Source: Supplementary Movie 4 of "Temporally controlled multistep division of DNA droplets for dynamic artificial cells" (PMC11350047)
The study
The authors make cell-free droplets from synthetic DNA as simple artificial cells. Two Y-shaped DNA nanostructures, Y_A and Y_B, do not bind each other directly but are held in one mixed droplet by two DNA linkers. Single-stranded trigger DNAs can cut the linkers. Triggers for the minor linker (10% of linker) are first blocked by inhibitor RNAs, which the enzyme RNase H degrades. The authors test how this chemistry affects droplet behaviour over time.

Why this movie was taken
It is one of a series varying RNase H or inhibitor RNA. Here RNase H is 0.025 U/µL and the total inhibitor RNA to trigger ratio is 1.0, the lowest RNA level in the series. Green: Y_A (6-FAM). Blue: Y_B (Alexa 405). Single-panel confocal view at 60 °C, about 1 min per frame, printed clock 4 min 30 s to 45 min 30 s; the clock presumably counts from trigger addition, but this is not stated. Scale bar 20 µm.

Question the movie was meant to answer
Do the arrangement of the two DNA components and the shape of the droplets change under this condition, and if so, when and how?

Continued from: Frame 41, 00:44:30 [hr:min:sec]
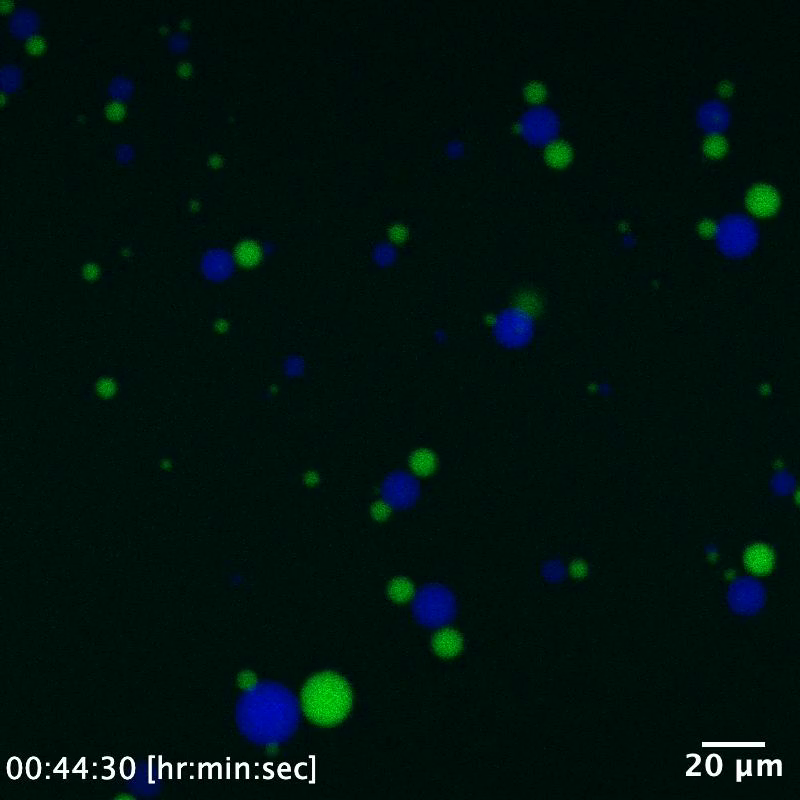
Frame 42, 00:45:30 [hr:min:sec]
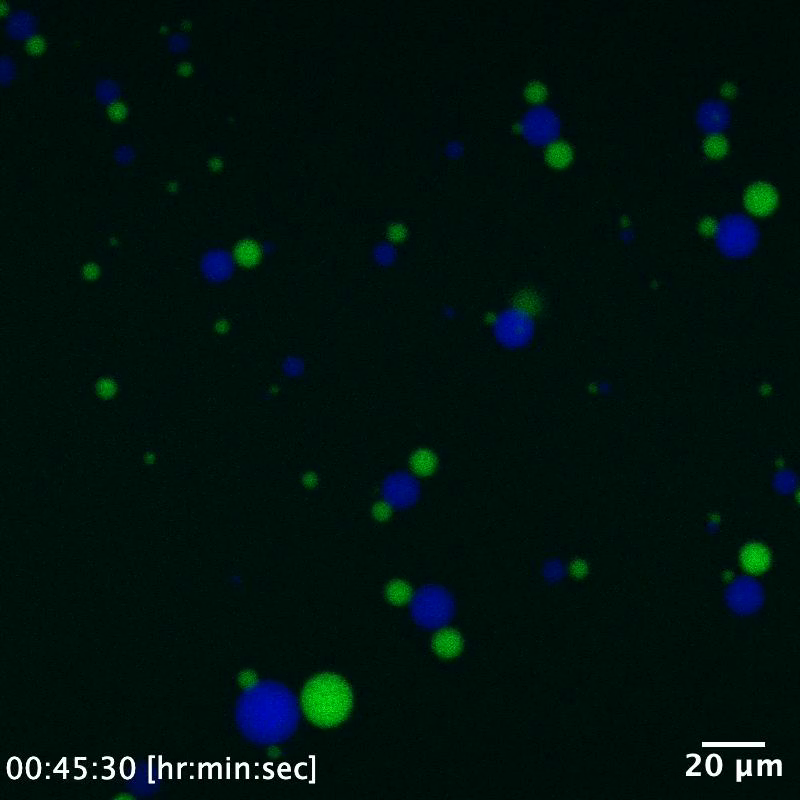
The system is essentially at its end state: Y_A and Y_B occupy separate, round droplets, with no new fusion or division in this last minute. Only movement remains. The tiny Y_A–Y_B pair at lower right moves about 10 µm past the mid-sized assembly and reverses its orientation, yet its two beads stay in contact. This strengthens the case for a few surviving bridges or another weak adhesion. At upper left, a Y_B core swings around a nearly stationary Y_A bead at constant spacing, suggesting a loose, pivoting contact. Several lone beads of either phase drift 5–10 µm, as free droplets would, while larger groups barely move.

Over the movie, mixed droplets first demixed internally, then became lobed and multi-part; tiny Y_A beads came loose from about 18–21 min and the small assemblies parted from about 24 min. Loss of the minor linker after RNase H digests the inhibitor RNA probably drove the later steps, but the movie shows neither reaction directly. The companion movies support a delay effect: with the same enzyme and more inhibitor RNA, the same sequence unfolds later.

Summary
Y_A and Y_B each bind their own kind, and two linkers bridge them into one mixed liquid. Triggers cut the linkers, and those for the minor 10% should stay blocked until RNase H degrades the inhibitor RNA. At 4 min 30 s the mostly round droplets already held fine Y_A-rich and Y_B-rich patches. These coarsened and from about 7 min 30 s made the surfaces lobed. By 14 min 30 s most small droplets were a Y_B core with one to three Y_A beads. Gaps and a few stray tiny Y_A beads appeared by 17–19 min, a tiny trio visibly split by 21 min 30 s, and the small assemblies parted from about 24 min, with some former partners 15–25 µm apart by 28 min 30 s. Larger droplets lagged. The largest became one Y_B core by 28–32 min, and its Y_A gathered into a near-sphere by 44 min 30 s. Both phases kept fusing with themselves, so their own pairing survived. Loss of the minor bridges probably drove the later steps, although no reaction is imaged.

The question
Yes, both change. The two components go from finely patterned at 4 min 30 s to separate domains by 10–17 min, and shape follows: round droplets become lobed, then multi-part, then separate round droplets. Traceable division starts by 21 min 30 s in the tiniest assemblies and remains incomplete at 45 min 30 s, when many mid-sized groups still touch or nearly touch. The frames at 4:30, 17:30, 21:30, 28:30 and 45:30 show this sequence. The movie answers what changes and when clearly, except that demixing began before the first frame. It answers how only partly: the order fits weakening Y_A–Y_B bridges. The companion movies add the comparison. An equal degree of Y_A/Y_B separation is reached at about 17 min here, but at about 31 and 38 min with RNA ratios of 1.5 and 2.0 at the same enzyme level. At ratio 1.5 it comes at about 65 min with half the enzyme and 19 min with twice as much. That supports an RNase H timer, though each condition is one movie with its own droplet sizes and focus.

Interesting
Y_A usually splits into several beads around a single Y_B core. Y_A may be the smaller phase or favour the outer surface, as the early Y_A-rich edge hints. At the end, 40-odd Y_A bodies in the section sum to about 0.6 of the volume of some 25 Y_B bodies, if each is a sphere, which fits a smaller phase, although one section cannot prove it. The pattern is fairly sure, the cause is not. Swapping the dyes, changing the Y_A:Y_B ratio and imaging in 3D would test it.

Some pairs stay together while moving: one tiny pair drifts over 40 µm and tumbles without parting. Uncut linker or another weak adhesion could hold it. Yet one free Y_B core lay within about 1 µm of a foreign Y_A bead for two minutes and moved on, so adhesion is not general. Persistent pairing is fairly sure; residual linker is a guess. A labelled linker, or extra unblocked minor-linker trigger added late, would test it.

The largest Y_A body takes about nine minutes to round up after its lobes join. Its shape relaxes with a time constant near 4.7 min (final diameter about 17 µm), against 3.7 min for a 10 µm body. Both give a viscosity-to-surface-tension ratio of roughly 26 s/µm, close to the 20–24 s/µm reported for other Y-shaped DNA droplets at 20 °C (PMC10044877). So these droplets flow slowly even at 60 °C, but the ratio cannot say whether viscosity is high or tension low. Slow relaxation may help delay large droplets, alongside coarsening distance or trigger entry. I am moderately sure. More droplet sizes, photobleaching recovery and a labelled trigger would separate these.

